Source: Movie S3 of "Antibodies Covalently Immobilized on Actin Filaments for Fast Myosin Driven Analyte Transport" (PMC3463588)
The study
The authors use a cell-free in vitro motility assay with purified rabbit skeletal muscle proteins. Heavy meromyosin (HMM, a motor fragment of myosin II) is adsorbed to a silanised coverslip, and actin filaments are added in a flow cell. Antibodies against rabbit IgG are chemically linked to the actin, and the authors test how such filaments behave with their antigen bound.

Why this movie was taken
It shows the version with the largest protein cargo. The antigen, rabbit IgG (500 nM), carries biotin and is made visible with TRITC-labelled streptavidin (50 nM), which has several biotin-binding sites. The single grey-scale channel is TRITC epifluorescence, so brightness reports streptavidin and not actin itself; streptavidin not on filaments would also show. One field, with a printed clock from 0.0 to 5.0 s, 26 frames, about 0.2 s apart. Scale bar 10 µm. The exact assay solution is not stated for this movie.

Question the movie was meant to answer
What do the streptavidin-labelled objects look like on the HMM surface, in size, shape and brightness, and which of them, if any, change position?

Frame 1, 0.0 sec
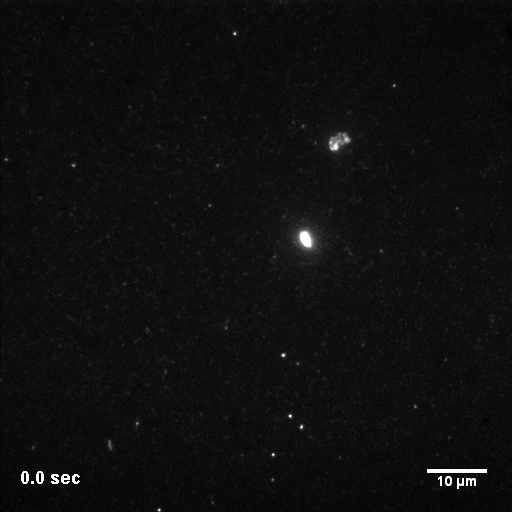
HMM heads anchored to the coverslip bind actin, hydrolyse ATP and push each filament along its length, barbed end trailing; with ATP, skeletal HMM typically slides bare actin at several µm/s. Here the filaments carry covalently linked anti-rabbit antibodies, which should capture biotinylated rabbit IgG, which in turn binds TRITC-streptavidin. Both antigen and streptavidin are multivalent, so they can load a filament, but they can also bridge filaments or clump in solution. The experiment asks whether the motors can still propel actin under this bulky load, or whether cargo blocks myosin sites or tethers filaments to the surface.

At time zero the streptavidin is very unevenly distributed. Most of it sits in a saturated oval body about 3 µm long and a lumpy, granular cluster about 4 µm across, both probably cross-linked aggregates that may or may not contain actin. Scattered compact puncta could be small complexes on short filaments or streptavidin stuck directly to the surface. One faint rod, roughly 2 µm long, near the lower left has the shape expected of a short, decorated filament, and a few dimmer streaks resemble it. Actin itself is unseen, and one frame cannot show which objects the motors are moving.

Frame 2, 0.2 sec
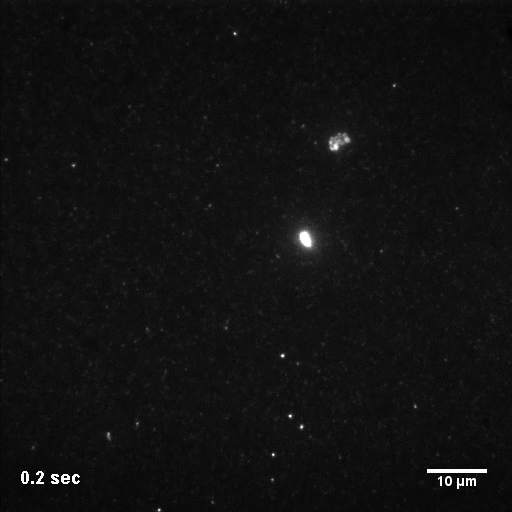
HMM appears to be propelling at least one cargo-bearing filament. The faint rod near the lower left has advanced about 1.5 µm, nearly along its own long axis, while keeping its orientation. That is roughly 7–8 µm/s, within the fast range reported for skeletal HMM with bare actin. Free diffusion could cover this distance in 0.2 s, but a loose rod would probably also turn or drift sideways, so one axial step favours motor sliding without proving it. If heads are driving it, the front should be the pointed end. The streptavidin now looks more compact and brighter toward that end, perhaps from uneven cargo or a slight change in tilt or focus.

Two much fainter streaks may be moving as well: one to the right of the oval has shifted about 1.1 µm, and one to its lower left about 0.9 µm toward the oval. Their signal is only some ten times the background noise, so a single step is weak evidence.

The oval body and granular cluster have not moved, nor have most compact puncta, consistent with aggregates or complexes stuck to the surface. One bright punctum below centre may have shifted about 0.15 µm, too little to call transport.

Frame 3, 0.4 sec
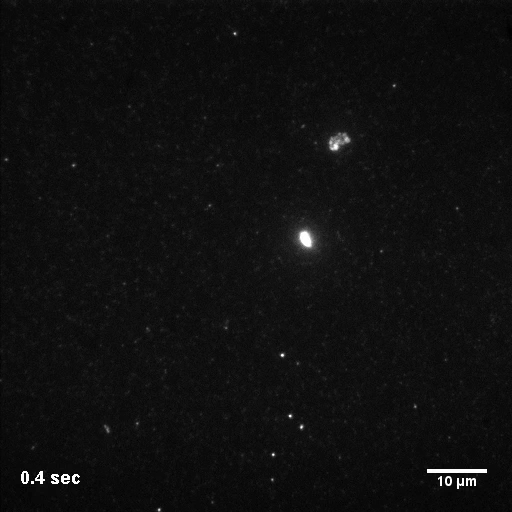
HMM is very probably sliding the cargo-bearing filament near the lower left, and two fainter ones with it. The rod has gone another 1.2 µm in the same general direction, about 6 µm/s and a little less than the previous step. The faint streak right of the oval takes a second step of about 1.5 µm away from it, roughly in the rod's direction, and the streak at the oval's lower left another 1.3 µm toward it, at a wide angle to both. Repeated, mostly axial steps are harder to explain by free diffusion, and one uniform flow could not carry these objects in such different directions while the puncta stay put.

The rod now tilts further to one side, its leading end veering left. In gliding assays the front of a filament swings thermally until the next head captures it, and the rest follows; that probably explains the turn. Its streptavidin resolves into two or three small clumps along roughly 1.5–2 µm, suggesting patchy cargo loading. The front-end brightening noted earlier has not persisted, so it probably reflected tilt or focus rather than lasting asymmetry.

The aggregates and bright puncta stay put; the punctum below centre moves only about 0.1 µm, which could be tethered jitter.

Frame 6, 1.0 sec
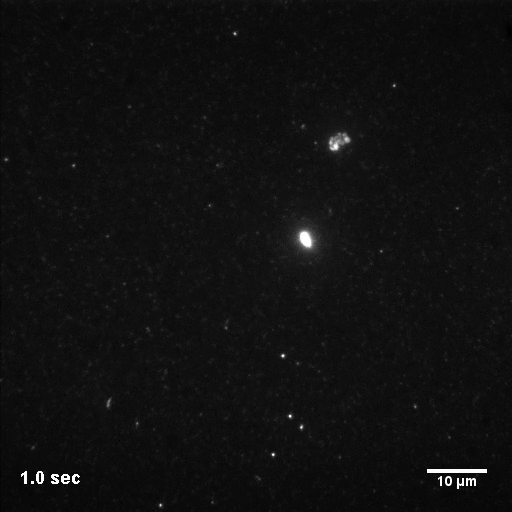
HMM is propelling at least four cargo-bearing filaments, so this bulky load does not by itself stop the motors. The rod near the lower left slides about 4.5 µm in 0.6 s, roughly 7–8 µm/s in similar steps, while its path bends left and then right. Its axis turns with its path, as expected when successive heads capture the swinging front and the body follows. Streptavidin now looks more continuous along the slightly bent rod, so the clumps seen earlier were weak evidence for patchy loading.

A dim, round spot near the bottom, fixed until 0.4 s, becomes a short, faint streak and travels about 2.5 µm leftward, mostly in the last 0.4 s. Its peak dims as it lengthens while its total signal hardly changes, so it was probably a filament held in a compact shape and then released.

The two very faint streaks on either side of the oval have each gone another 4–5 µm. The right-hand one slides past the oval, bending gently, and the left-hand one closes on it, both near 7–8 µm/s. Another spot at the bottom edge shifts about 0.8 µm inward, possibly a further, slower mover.

The large aggregates and most bright puncta remain fixed, consistent with surface attachment; the punctum below centre still shows only small displacements.

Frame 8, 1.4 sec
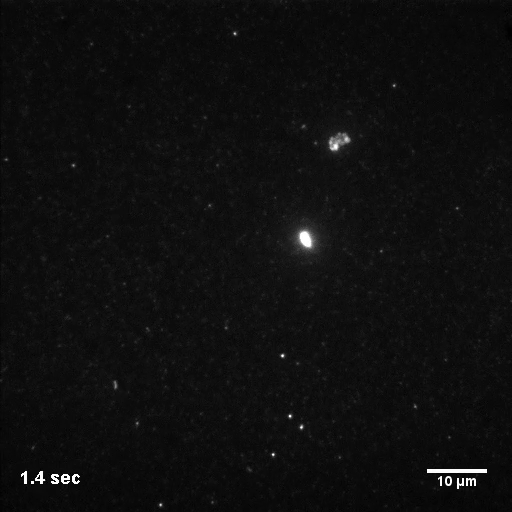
HMM keeps propelling the cargo-bearing filaments, each steering its own path. The rod near the lower left advances about 3.2 µm in 0.4 s, roughly 8 µm/s in two similar steps, so its antibody and streptavidin load shows no sign of stalling the motors. It leans right, then swings slightly left of vertical while its track straightens, consistent with new heads capturing the fluctuating front.

The dimmer filament near the bottom slides about 2.1 µm at a steady 5 µm/s or so, turning from leftward to diagonally forward along its tilted axis. Continued axial travel strengthens motor-driven sliding over diffusion. Its lower speed could reflect extra drag or tethering from cargo, or fewer engaged heads; brightness this faint cannot decide.

The very faint streak right of the oval has now passed it, sliding about 2.4 µm at some 6 µm/s and straightening. The other keeps closing on the oval from the lower left at 5–6 µm/s. Another faint streak shows at the left edge of the field, too newly seen to call moving.

The spot at the bottom edge stays put, so the earlier suggestion of a slower mover there is weakened. The aggregates and bright puncta remain anchored, and the punctum below centre shifts less than 0.1 µm.

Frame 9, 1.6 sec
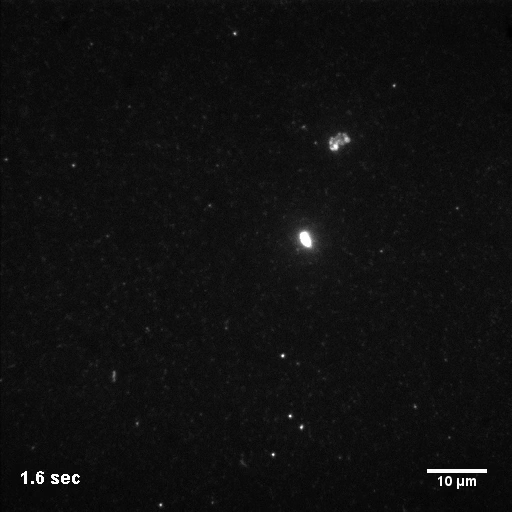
HMM keeps both brighter filaments sliding, and the dimmer one near the bottom is now visibly bending as it steers. Its rear still lies along the old diagonal while its front has swung toward the rod's direction of travel, as expected when new heads catch a wandering tip and the body follows. Its streptavidin now spans about 2 µm, having been more compact before, probably because it lies flatter or in better focus rather than because it gained cargo. Its centre moves about 1.4 µm, suggesting 7 µm/s, but the shape change makes that uncertain; the earlier idea that this filament is slower because of drag or tethering is therefore weakened.

The rod near the lower left advances another 1.5 µm, about 7–8 µm/s, and straightens along its path. A dim gap near its rear hints at patchy loading, though such gaps have not persisted before.

The faint streak at the left edge has slid about 1.4 µm into the field, and another shows at the bottom edge below the scale bar. The streak closing on the oval has reached its margin, slowing to about 0.7 µm in this step and appearing as a small, brighter spot, perhaps caught there.

The aggregates and bright puncta remain anchored.

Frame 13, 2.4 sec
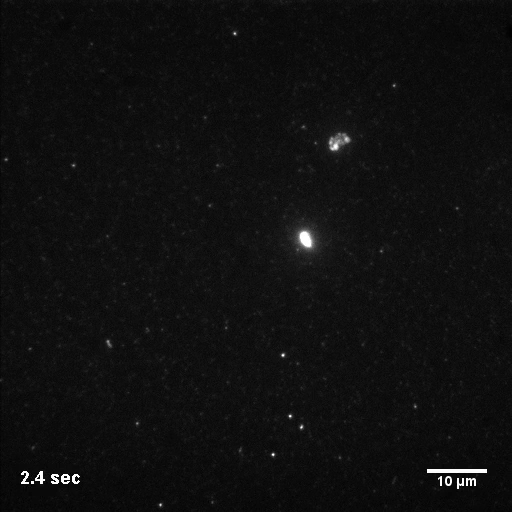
HMM keeps the rod near the lower left sliding, while three fainter filaments snag at separate places. The rod advances about 5.8 µm in 0.8 s, a steady 7 µm/s or so. It leans slightly right, then its front swings left, and only in the next step does its path turn left, as expected if heads capture the tip and the body follows.

The dimmer filament near the bottom moves about 1 µm by 1.8 s, then nearly stalls, covering only about 0.6 and 0.2 µm in the next two steps. Its streptavidin curls into a hook, then a brighter compact spot of similar total signal, before it moves about 0.9 µm forward by 2.4 s. A pinned front with heads still pushing the rear would buckle it this way, perhaps through bridging cargo or an inactive head, though tilt or a tight turn could contribute. This revives the tethering idea weakened earlier.

The left-edge streak slides at 7–9 µm/s until 2.0 s, slows, and by 2.2 s is a spot about twice as bright that moves only 0.1 µm in the last step. The streak that reached the oval is now a fixed spot on its margin. The streak that entered below the scale bar has slid about 5 µm, near 6–7 µm/s, bending left and then right, so it is probably motor-driven. The streak beyond the oval slides on toward the granular cluster's left. The aggregates and bright puncta remain anchored.

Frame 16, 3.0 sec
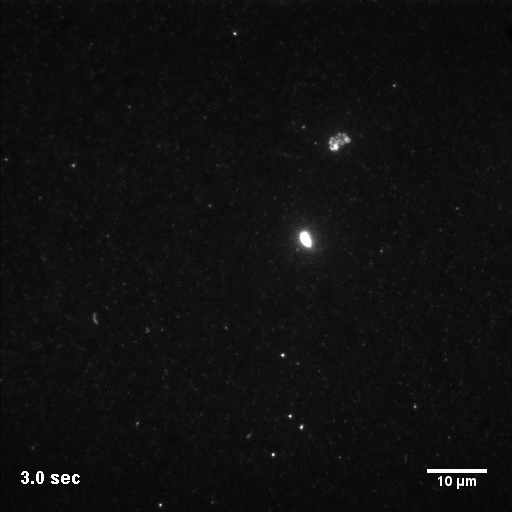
HMM is now propelling at least five cargo-bearing filaments in this field, and one held filament has come free. The left-edge streak stays a bright compact spot, within 0.1 µm, until 2.8 s, then by 3.0 s is a dim extended streak about 1 µm further on, and its old site is empty. That is what a snag by bridging cargo or an inactive head, followed by release, should look like.

The faint streak under the scale bar has moved about 4 µm roughly along its own axis and turned more upright, about 7 µm/s. The dimmer filament near the bottom is sliding again, about 0.8 µm in each of the first two steps and 1.1–1.2 µm in the last, so it rises from roughly 4 to 6 µm/s while its front veers right. Its earlier stall was therefore reversible too, and residual drag might explain its slower restart.

The rod near the lower left advances about 4.7 µm, roughly 7–9 µm/s. It straightens, leans further left, then bends as its front swings back while its rear keeps the old heading, again fitting tip capture. The streak beyond the oval gains about 5 µm, turning left. Near the upper left, a barely detectable streak has been sliding opposite to the rod since about 1.8 s. The spot at the oval's margin stays held, and the aggregates and bright puncta remain anchored.

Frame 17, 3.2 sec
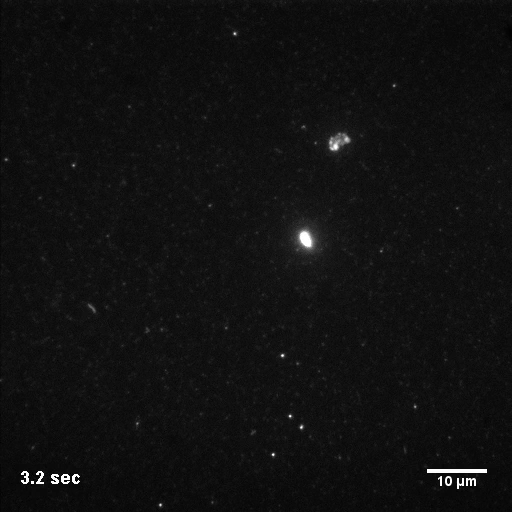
HMM keeps the rod near the lower left sliding through a left turn without any sign of braking. The rod advances about 1.9 µm in 0.2 s, roughly 9 µm/s, and its rear now lies about where its front was, so the body has followed the tip by about one filament length. The front leans left while the rear stays steeper, so the upright swing at 3.0 s did not set a lasting heading. Newly engaged heads probably caught the tip after it wandered back.

The dimmer filament near the bottom moves about 0.9–1 µm forward and to the right, near 5 µm/s, so its restart has not carried it to the rod's speed. Its streptavidin looks shorter and clumpier, perhaps from renewed buckling or tilt, but it has not stalled. The faint streak under the scale bar advances about 1.3 µm along its upright axis, near 6–7 µm/s. The left-hand streak released by 3.0 s takes another step of about 1.5 µm, near 8 µm/s, so its restart is confirmed and was rapid. The streak beyond the oval also gains about 1.6 µm, still heading left of the granular cluster.

The spot at the oval's margin stays held, and the aggregates and bright puncta remain anchored.

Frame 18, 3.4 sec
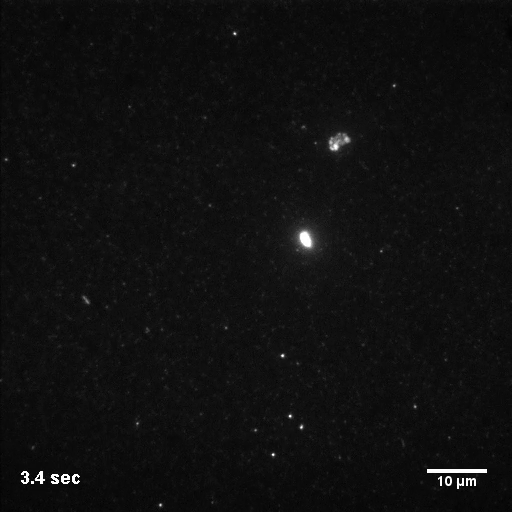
HMM is still sliding at least five filaments, but the dimmer one near the bottom is probably snagging again. Its streptavidin has contracted from a clumpy patch to a brighter compact spot, and it advances only about 0.6 µm, near 3 µm/s, down from about 5. It looked similar during its earlier stall, so cargo bridging to the surface or an inactive head may again be holding the front while other heads push the rear. One step cannot separate that from the filament tilting off the surface.

The rod near the lower left gains another 1.6–1.7 µm, about 8 µm/s, and straightens along the left-leaning heading its front took in the last turn. Its rear now lies about where its front was, so the body has followed the tip. The faint streak under the scale bar slides about 1.3 µm and begins to lean left, steering in the same way. The left-hand streak keeps up about 8 µm/s toward the rod's earlier track, so nothing of its snag remains, while the streak beyond the oval takes a shorter step of about 1 µm.

The spot at the oval's margin stays held, and the aggregates and bright puncta remain anchored.

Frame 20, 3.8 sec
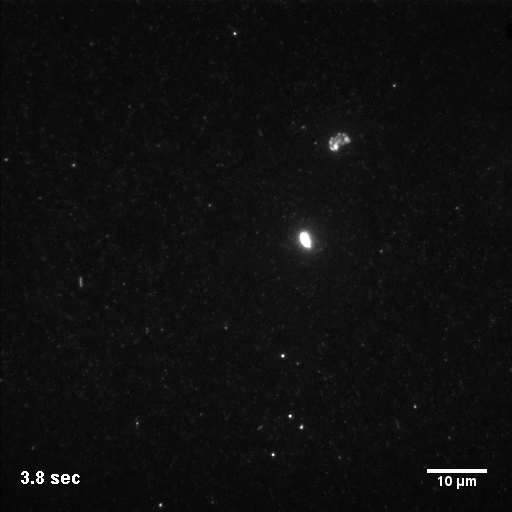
HMM frees the dimmer filament near the bottom again after a second brief stall. Its streptavidin stays a compact spot that moves only about 0.3 µm by 3.6 s, then stretches into a streak roughly 1 µm long and advances about 0.6 µm forward and to the right by 3.8 s. Compaction and slowing, followed by lengthening and restart, has now recurred, which favours intermittent snagging by cargo or an inactive head. Weak capture with the filament tilted off the surface could look similar.

A filament may also be leaving the oval. The spot held at its margin since 1.6 s dims, and by 3.8 s a faint streak lies about 1.5 µm away on a new heading. In the same interval the oval, otherwise still, jumps about 0.1 µm and turns a few degrees. The motors may have pulled a filament free of this aggregate, though the link is a guess.

The rod near the lower left keeps about 8 µm/s through a rightward turn. It is bowed at 3.6 s, its front upright while its rear keeps the left lean, and by 3.8 s the whole body is upright, so the rear has followed the tip. The streak under the scale bar gains about 3.2 µm, also near 8 µm/s, and the left-hand streak and the one beyond the oval slide at about 7 µm/s. The granular cluster and bright puncta remain anchored.

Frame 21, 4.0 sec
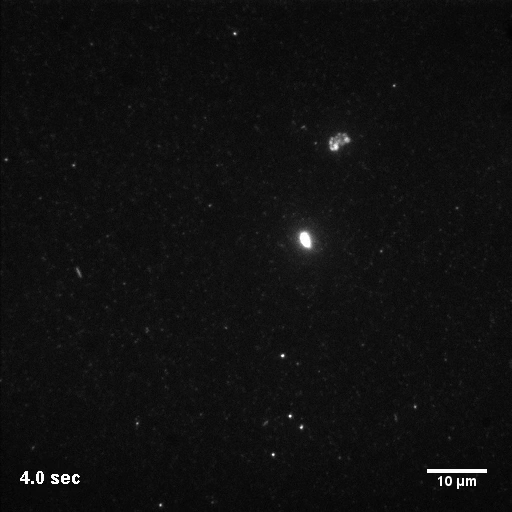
HMM has the dimmer filament near the bottom sliding freely again. It advances about 1.1–1.2 µm forward and to the right in 0.2 s, near 5–6 µm/s and roughly along its own axis, while its streptavidin stays drawn out as a streak more than 1 µm long. Speed again recovers with the extended shape, as after the first stall, so any snag on cargo or an inactive head was probably transient. A filament settling back onto the motors would look similar.

The rod near the lower left keeps about 8 µm/s and has turned left once more. Its rear lies close to where its front was and the whole body is straight on the new heading, consistent with heads catching a swinging tip and the body following. The faint streak under the scale bar moves about 1.3 µm, near 6–7 µm/s, with its length unchanged, so it shows no sign of slowing or buckling.

The streak leaving the oval takes a second step of about 1.1 µm on its new heading, which supports release. The left-hand streak gains about 1.8 µm toward the rod's old track, and the one beyond the oval about 1.1 µm.

The oval keeps its new position, and the granular cluster and bright puncta remain anchored.

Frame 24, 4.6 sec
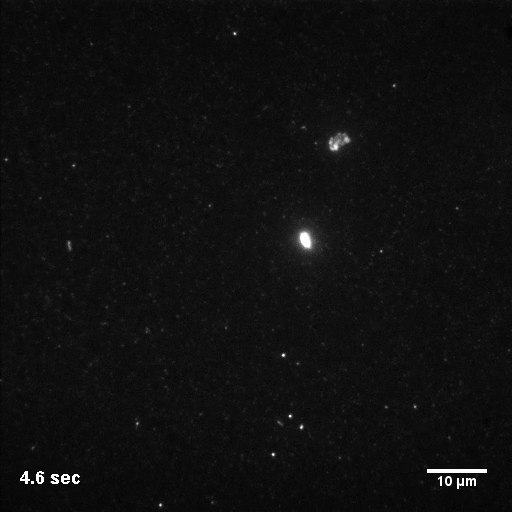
HMM keeps most cargo-bearing filaments moving, while the one under the scale bar probably snags. The rod near the lower left holds about 7–8.5 µm/s, kinking at 4.2–4.4 s as its front becomes upright before its rear, consistent with tip capture.

The dimmer filament near the bottom arcs through roughly 80° to its right in 0.6 s at about 4–5 µm/s. Its streptavidin briefly compacts at 4.4 s without a stall, then lengthens along the new heading, so compaction alone is weaker evidence of snagging than I suggested; sharp bending could shorten it too.

The streak under the scale bar moves about 2 µm by 4.4 s, becomes a compact spot about twice as bright with a similar total signal, and then shifts only 0.3 µm, as expected if cargo or an inactive head holds it. The left-hand streak, followed since it entered at 1.4 s, now crosses the track the rod took near 2.8 s at 7–8 µm/s and carries on. The streak beyond the oval swings through a tight right-hand turn left of the granular cluster at about 7 µm/s without stalling, so a sharp turn need not slow a filament. The one released from the oval slides away at about 6–7 µm/s. The aggregates and most bright puncta remain anchored.

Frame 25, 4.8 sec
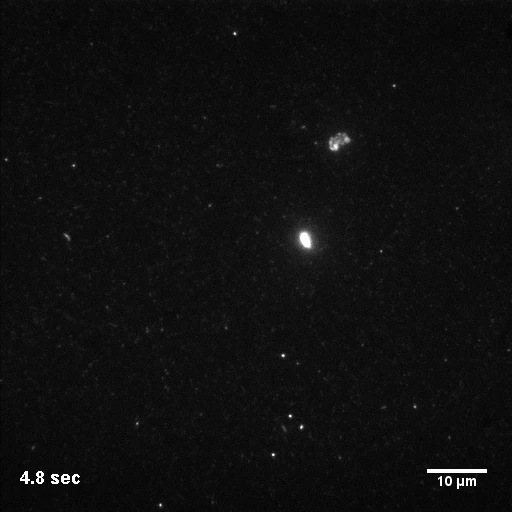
HMM keeps the bright rod sliding and again steers it from the tip: it gains about 1.5 µm, near 7–8 µm/s, while its front swings sharply left and its rear keeps the nearly upright heading.

The dimmer filament near the bottom continues its rightward arc, advancing about 1.1–1.2 µm, near 6 µm/s, and turning steeper. Its streptavidin stays drawn out along the new axis, so the turn has not slowed it.

The filament under the scale bar may be coming free. Its compact spot has lengthened into a short streak shifted about 0.4 µm leftward, which resembles the restarts of the dimmer filament and the left-hand streak, though one step at this signal level could also be tilt or rebinding.

The left-hand streak moves another 1.6–1.7 µm, near 8 µm/s, and is now beyond the rod's old track. It travels rightward, so crossing a path another filament has used neither stopped nor redirected it. The streak beyond the oval has completed its turn and slides rightward at about 7 µm/s, while the one released from the oval continues away from it. The aggregates and bright puncta remain anchored.

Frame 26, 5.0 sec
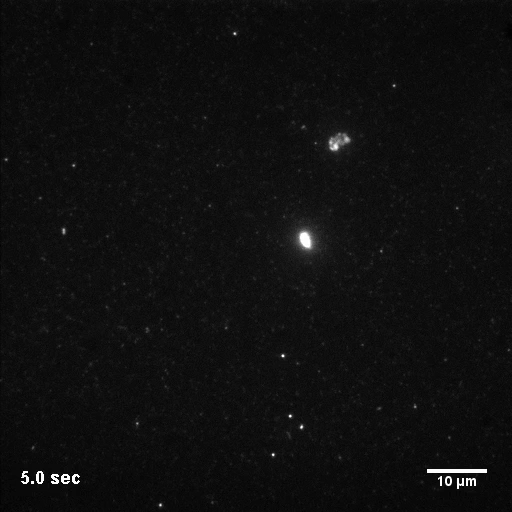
HMM is still moving at least six cargo-bearing filaments at the end, but the bright rod may be hesitating. Its centre advances only about 1.1 µm, near 5–6 µm/s and its shortest step, and its streptavidin shortens to its brightest, most compact form, upright, with nearly unchanged total signal. The left swing of its front at 4.8 s was not kept. A front briefly held while heads push the rear would bunch it this way, but a sharp bend or tilt could also do so, isolated steps nearly as short occurred without a stall, and the movie ends before a restart could be seen.

The dimmer filament near the bottom gains about 1.3 µm along its axis, near 6–7 µm/s. The one under the scale bar moves another 0.8 µm leftward, supporting release from its snag. The left-hand streak advances about 1.2 µm rightward, the one beyond the oval about 1.2 µm, and the one released from the oval about 1.5 µm.

The aggregates and bright puncta remain anchored. Streptavidin-bearing filaments can therefore still glide in many directions under this load, mostly as faint, short streaks, while most of the signal sits on immobile clumps.

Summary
Surface-bound HMM heads use ATP to push actin along its length, and here the actin carries antibody, biotinylated IgG and TRITC-streptavidin. From 0.0 to 5.0 s, one rod about 1.5–2 µm long near the lower left travelled some 36 µm net, averaging nearly 8 µm/s. Its front turned first and its rear followed, as expected if new heads capture a fluctuating tip, and its total signal stayed within about 15%, so it shed no obvious cargo. At least seven fainter streaks also slid, mostly at 5–8 µm/s. A dimmer filament near the bottom was held until 0.4 s, glided, nearly stalled around 2.0–2.2 s and 3.4–3.6 s, and curved to its right. One streak entered from the left edge by 1.4 s, was held from 2.2 to 2.8 s and then crossed the rod's old track. One entered below the scale bar by 1.6–1.8 s and was held near 4.4–4.6 s. One, visible from the start, ran about 34 µm past the oval and turned back near the granular cluster. Another reached the oval at 1.6 s and probably left it by 3.8 s. The different directions argue against flow, and the sustained axial travel against diffusion. The large aggregates and nearly all bright puncta stayed essentially fixed, so heavy cargo did not stop every filament.

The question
The movie answers this partly. It clearly shows two large immobile bodies: a saturated oval about 3 µm long, which made one 0.1 µm jump at 3.6 s, and a granular cluster about 4 µm across. Compact puncta, several of them bright, also stay essentially fixed (compare 0.0, 3.0 and 5.0 s). The objects that travel are dim, short rods or streaks, about 1–2 µm long: the lower-left rod and the streak beyond the oval in every frame, the bottom filament from 0.6 s, the left-hand streak from 1.4–1.6 s, the one under the scale bar from 1.6–1.8 s, and at least two barely detectable ones near the upper left. Because actin is unseen, the movie cannot show whether stationary objects contain filaments, what fraction of filaments move, or how much cargo each carries. Without an unloaded control, it cannot show whether cargo slows them.

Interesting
First, holding was reversible in several filaments. The bottom filament, the left-hand streak and the one under the scale bar each shrank to a compact, brighter spot while slowed or stopped, then lengthened and moved on. This could mean transient tethering by multivalent cargo or inactive heads, with the rear pushed into a buckle. I am fairly sure of the stalls, less of the cause. Streptavidin cross-links are known to block motility of biotinylated actin on HMM, and cargo effects there were mostly all-or-none (PMC3578877). Two-colour actin and streptavidin imaging, with streptavidin titration or monovalent streptavidin, would test it.

Second, the bottom filament kept turning to its right, roughly two-thirds of a loop by 5.0 s, whereas the bright rod and the streak beyond the oval turned both ways. Uneven cargo drag, a curved filament or chance could explain this; one example gives low confidence. Turning statistics from many loaded and bare filaments, with image handedness checked, would test for bias.

Third, visible streptavidin moved only on dim objects, and most movers were fainter than the stationary puncta. Cross-linking may impose a threshold above which complexes anchor, or bright clumps may lack actin altogether. In related work, more streptavidin per filament lowered the fraction moving but hardly changed the speed of those that moved, and streptavidin also stuck directly to the HMM surface (PMC3578877), so both remain possible. I am confident of the pattern in this small field, not of the mechanism. Counting streptavidin per actin-labelled filament against speed, across antigen concentrations, would separate these.

